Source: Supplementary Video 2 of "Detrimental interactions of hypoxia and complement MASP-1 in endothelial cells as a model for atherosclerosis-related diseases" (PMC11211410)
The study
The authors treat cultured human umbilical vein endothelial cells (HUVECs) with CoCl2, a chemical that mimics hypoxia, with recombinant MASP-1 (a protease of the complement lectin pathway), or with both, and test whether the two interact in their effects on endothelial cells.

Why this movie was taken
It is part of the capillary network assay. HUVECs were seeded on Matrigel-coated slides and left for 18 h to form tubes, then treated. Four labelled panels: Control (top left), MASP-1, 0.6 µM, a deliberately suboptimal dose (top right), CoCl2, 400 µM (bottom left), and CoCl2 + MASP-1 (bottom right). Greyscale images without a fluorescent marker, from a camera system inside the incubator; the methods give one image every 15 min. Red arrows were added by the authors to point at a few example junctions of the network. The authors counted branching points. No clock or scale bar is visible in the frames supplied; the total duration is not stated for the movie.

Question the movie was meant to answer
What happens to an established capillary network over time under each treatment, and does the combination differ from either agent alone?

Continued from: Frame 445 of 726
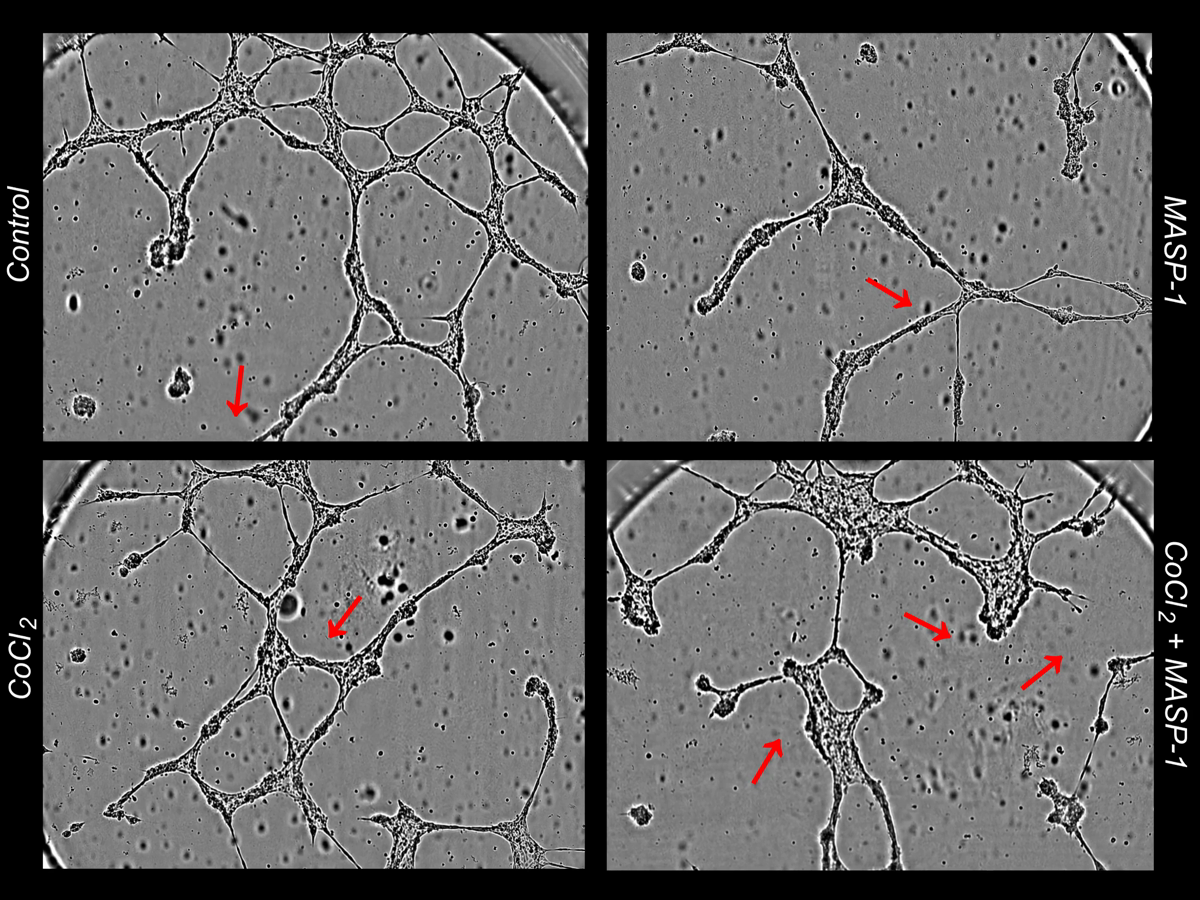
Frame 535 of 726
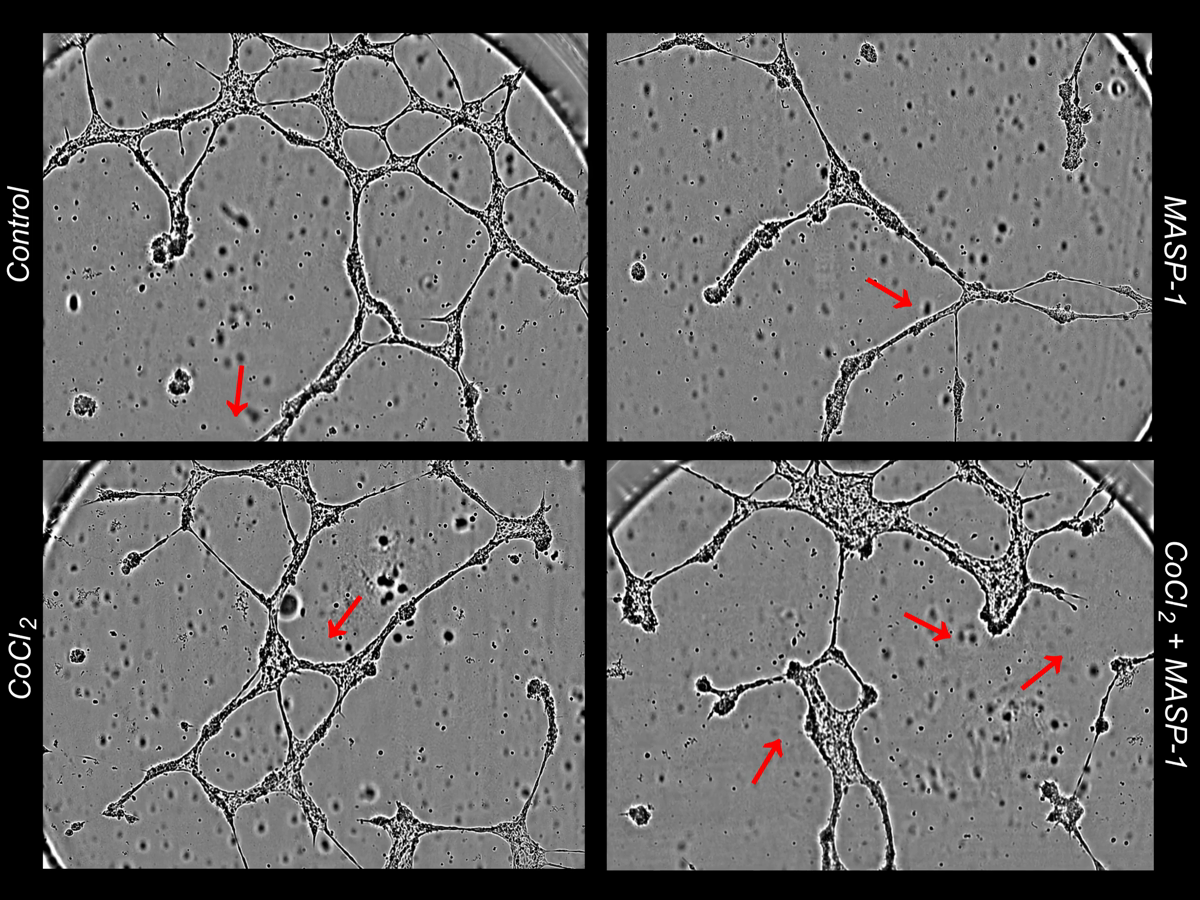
The networks stay in the slow phase, with no main link parting in any well. The surviving long cords hold each other under near-balanced tension, while free ends shorten and small meshes go on shrinking.

With MASP-1 alone, the left cord's free end creeps further toward the central node and thickens into a knob. The spike on that node is nearly absorbed, and the right-hand column shortens a little. The left cord also narrows to a neck where it joins the node, probably because its cells gather into clumps on either side. Since its far end is free, little tension should load that neck, so it need not snap as the earlier bridges did. The thread beneath the arrowed junction still holds.

In the combination well, the left clump and the right-hand node's tip compact slightly, while the cord carrying the lower cluster persists. The control's triangular mesh loses about another quarter of its area, so even a mesh whose cords are anchored all round can be drawn shut. In CoCl2 alone, the link closing the large upper right mesh is now bridged at one end by a fine thread only. The lost branch points are not rebuilt in any well, so the cells show no sign of repairing the network by new sprouting.

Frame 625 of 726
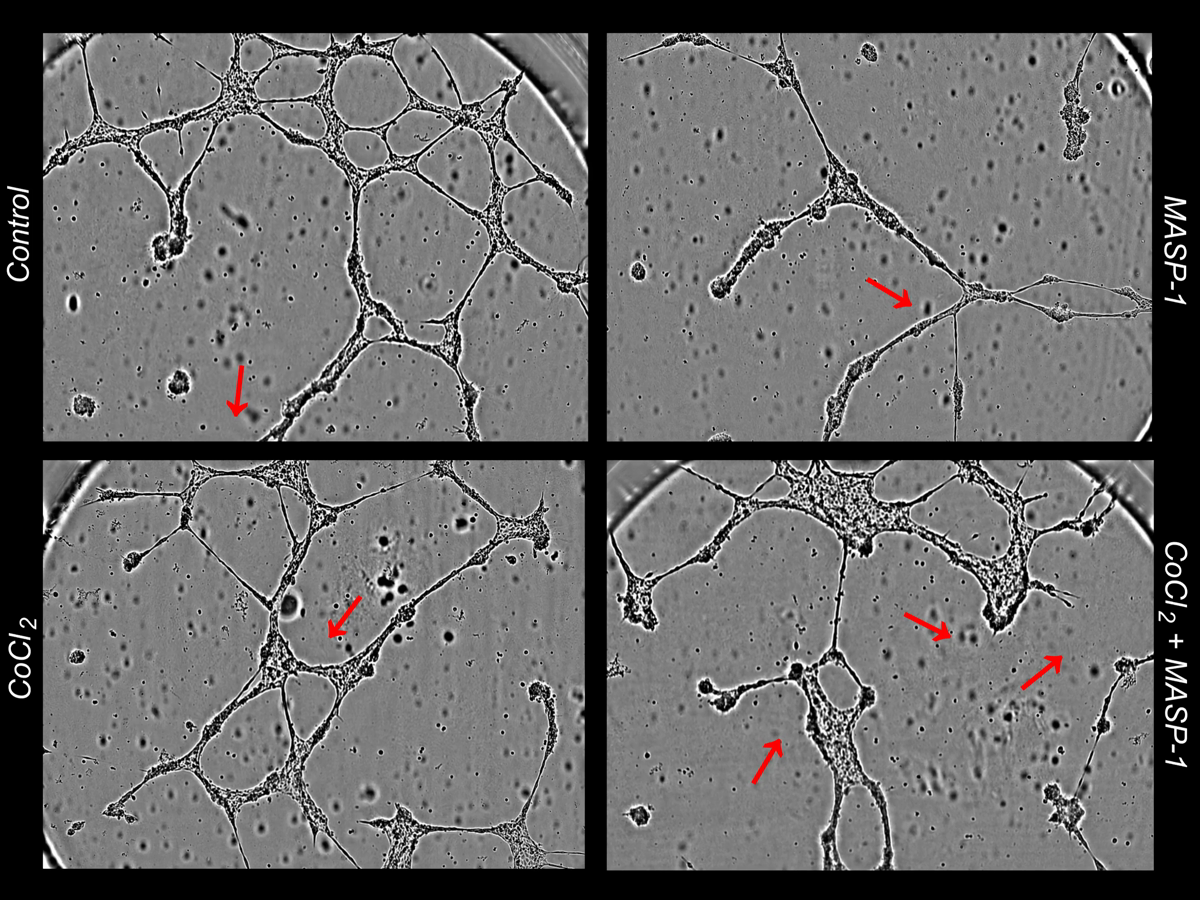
The networks stay in the slow phase, and no main link parts in any well, but one that will bear watching is weakening. With MASP-1 alone, the long link joining the uppermost left cord to the next node thins to a thread along part of its length, as its cells gather toward the two ends. Earlier links in this well thinned in the same way.

The left cord's free end and the severed right-hand column each retract slightly. The left cord's neck persists, which fits the idea that it carries little load. The thread beneath the arrowed junction also holds, although it is slender and anchored at both ends, so its cells must still keep enough adhesion to bear the tension.

In the combination well, the forked tip of the lower cluster's free arm draws together and the right-hand node's tip pulls up slightly, probably through continued contraction between joined cells. The central cord still ties the cluster to the upper network.

Control and CoCl2 alone keep their frameworks, though the control's triangular mesh loses about two fifths of its remaining area. The earlier losses in the MASP-1 wells therefore persist without progressing to general collapse, and no broken bridge is rebuilt.

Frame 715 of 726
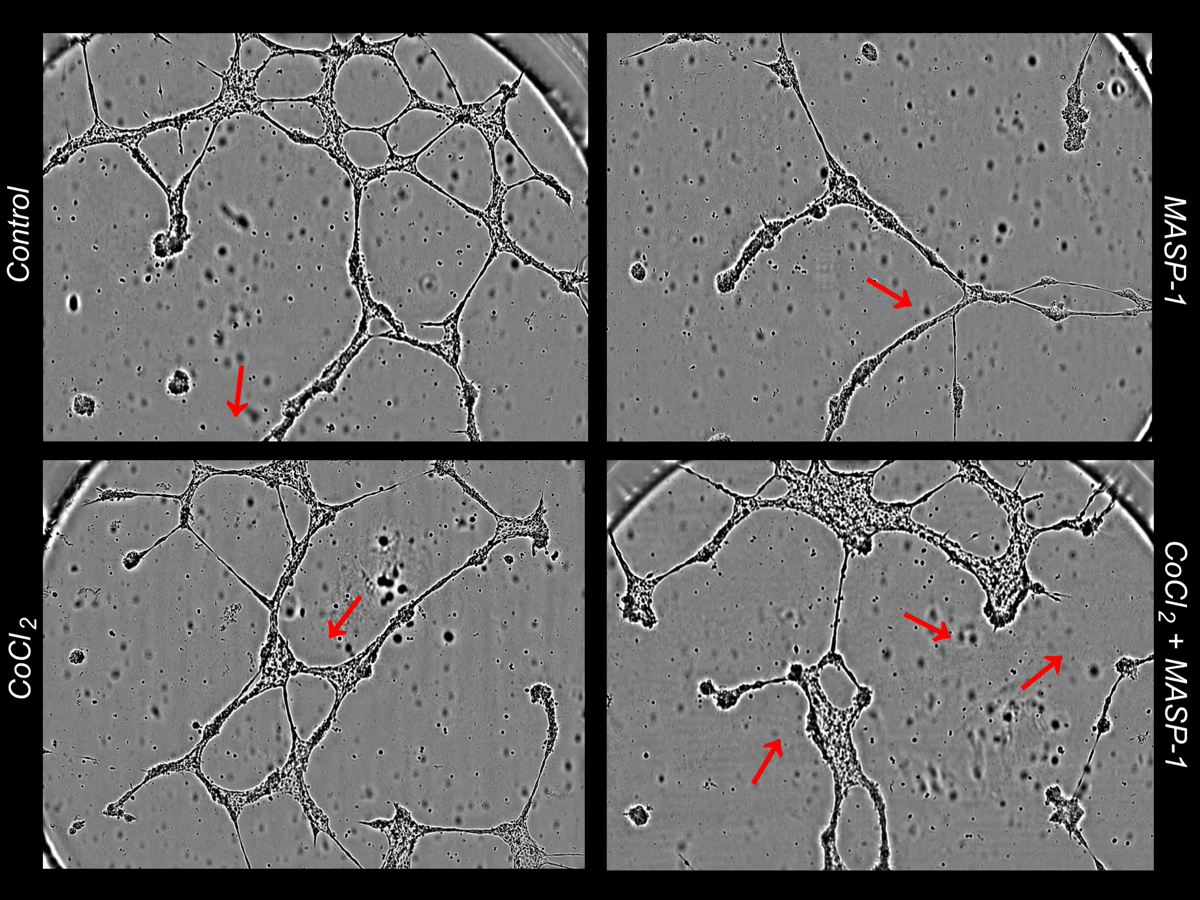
Pruning has not quite ended: with MASP-1 alone, the thinned link joining the uppermost left cord to the next node parts early in this interval. Its facing ends then draw back, and the node it served is left with a short spike. Slow thinning therefore still ends in failure about a day into treatment. Elsewhere in that well, the left cord's free end and the severed right-hand column shorten slightly, while the thread beneath the arrowed junction survives.

In the control, the triangular mesh beside the lower junction, shrinking throughout, nearly closes as its bordering cords draw together; its area is now less than a tenth of its starting value. Branch points can therefore also be lost by merging, without any break, and without either agent. This probably reflects cell-cell adhesion and contraction.

In the combination well, the lower cluster's free arm compacts at its tip, the right-hand node's fine side process shortens, and the central cord holds. CoCl2 alone changes little, although the link closing its large upper right mesh hangs on by a fine thread.

Overall, both MASP-1 wells lose more long links than control or CoCl2 alone. These single fields do not establish that the combination exceeds MASP-1 alone; that needs replicate branch-point counts.

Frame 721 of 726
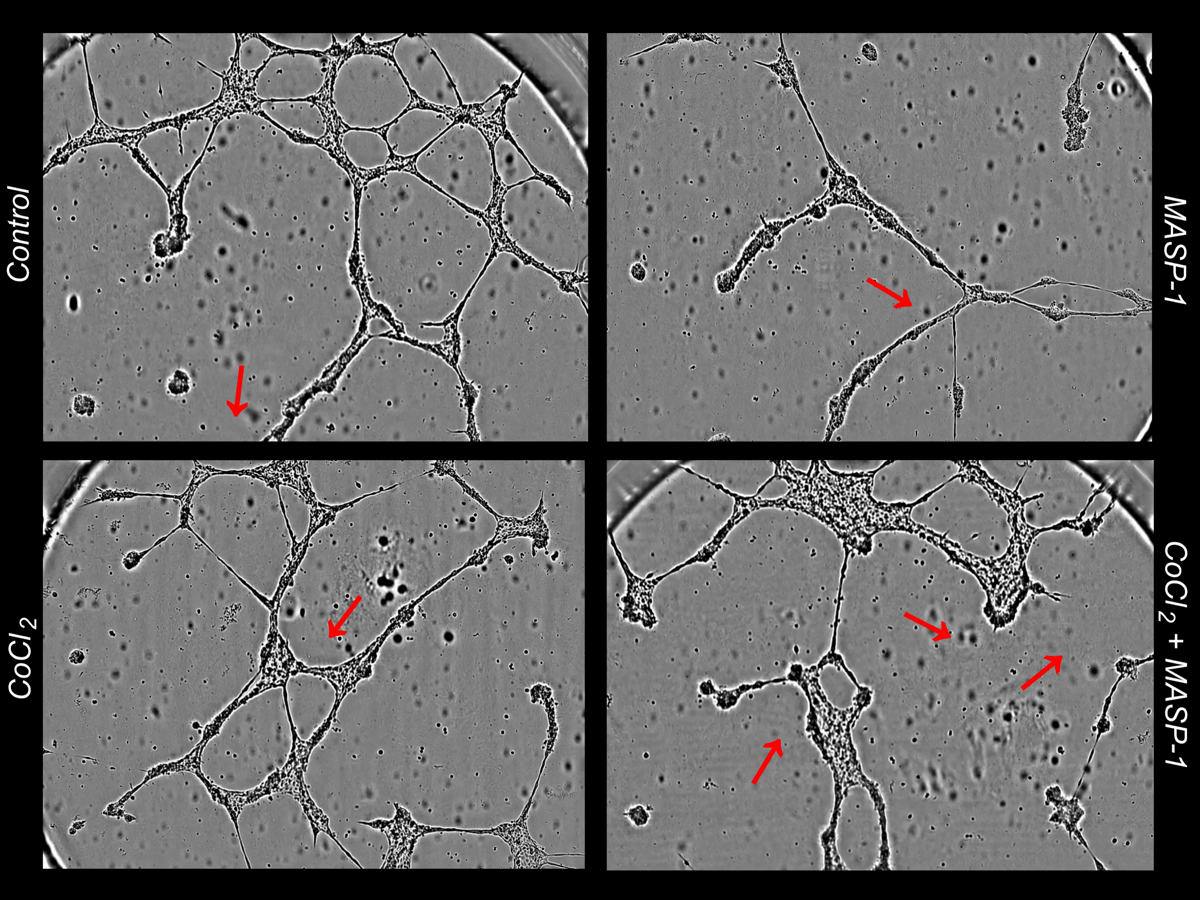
The movie ends by holding the networks' last recorded state, so these frames show no new behaviour: they repeat one image, and the stillness cannot tell us whether the cells have stopped pulling.

The slender survivors are the most informative part of that final state. In the MASP-1 well, the thread beneath the arrowed junction still runs straight to its small cell clump. In the combination well the single cord still holds the lower cluster, and in the CoCl2 well a fine thread still completes the large upper right mesh. All are probably under tension, which would require their cells to keep working adhesions to the matrix and to each other. The MASP-1 wells therefore end with fewer connections but still cohesive cords, which fits selective loss of weak links better than wholesale cell death, although unlabelled images cannot test viability.

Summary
Endothelial cells on Matrigel hold a network together by gripping the gel, joining their neighbours and pulling through actomyosin. A branch point lasts while those pulls balance. At frame 1, all four wells held established networks. By frame 33 weak links had parted in three wells, including the control. The MASP-1 well lost two more by frame 85 and three more by frame 137, when the combination well also lost its left bridge. By frame 273 two thinned strands in the MASP-1 well had failed, and a curved cord in the combination well had gone some hours after its neighbour. By frame 355 one more thin link had parted in the MASP-1 well and one in the CoCl2 well. After that, free ends shortened, small meshes shrank and cells packed into nodes in every well, and one further MASP-1 link thinned and parted between frames 625 and 715. No lost bridge was durably rebuilt. The movie shows about 97 recorded images, each held for seven or eight frames. At the stated 15 min per image it spans about 24 h, so frame 137 is near 5 h, frame 355 near 12 h and frame 625 near 21 h.

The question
The movie answers it partly. Established networks prune and compact in every well, and the arrowed example junctions disappear in all four by frame 137. Long-range connections are lost most in the two MASP-1 wells, mainly between frames 1 and 355. A rough measure of cell-covered area, which misses the thinnest cords, falls by about 30% in control, a quarter or slightly more with CoCl2, a third with the combination, and more than half with MASP-1 alone. CoCl2 alone keeps its large meshes but loses several small ones and a few thin links. An excess of the combination over MASP-1 alone is not visible here: the MASP-1 field loses the most. The wells started with different cell densities and architectures, and each is one field. Synergy therefore needs replicate branch-point counts, normalised to each starting network.

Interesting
1. Branch points disappear in two ways: links break, or small meshes fill. The combination well's upper node becomes nearly solid, and a control triangular mesh shrinks steadily from the start to under a tenth of its area. A count merges these processes. I am confident both occur, but not that treatment alters their balance. In confluent HUVECs a higher MASP-1 dose activates Rho-kinase-dependent myosin phosphorylation and disrupts VE-cadherin (PMC6509239), so it could favour either. Scoring breaks and closures separately at matched density, with labelled VE-cadherin, would test it.

2. Breaks may pass load to neighbouring cords. In the combination well the left bridge fails by frame 137 and the curved cord above it by frame 273. Yet a thin thread in the MASP-1 well survives throughout, so adhesion probably matters as well as width. Confidence is low to moderate. Laser-cutting single cords while measuring gel traction, with or without ROCK inhibition, would test it.

3. Broken ends do not lastingly reconnect, even in control; at the CoCl2 arrow two facing processes nearly met and then withdrew. Sprouting capacity may be exhausted, or the remodelled gel may no longer guide cells. The absence of lasting repair is clear in these fields, but its cause is unknown. MASP-1 washout, fresh VEGF, and viability and actin reporters could separate these explanations.

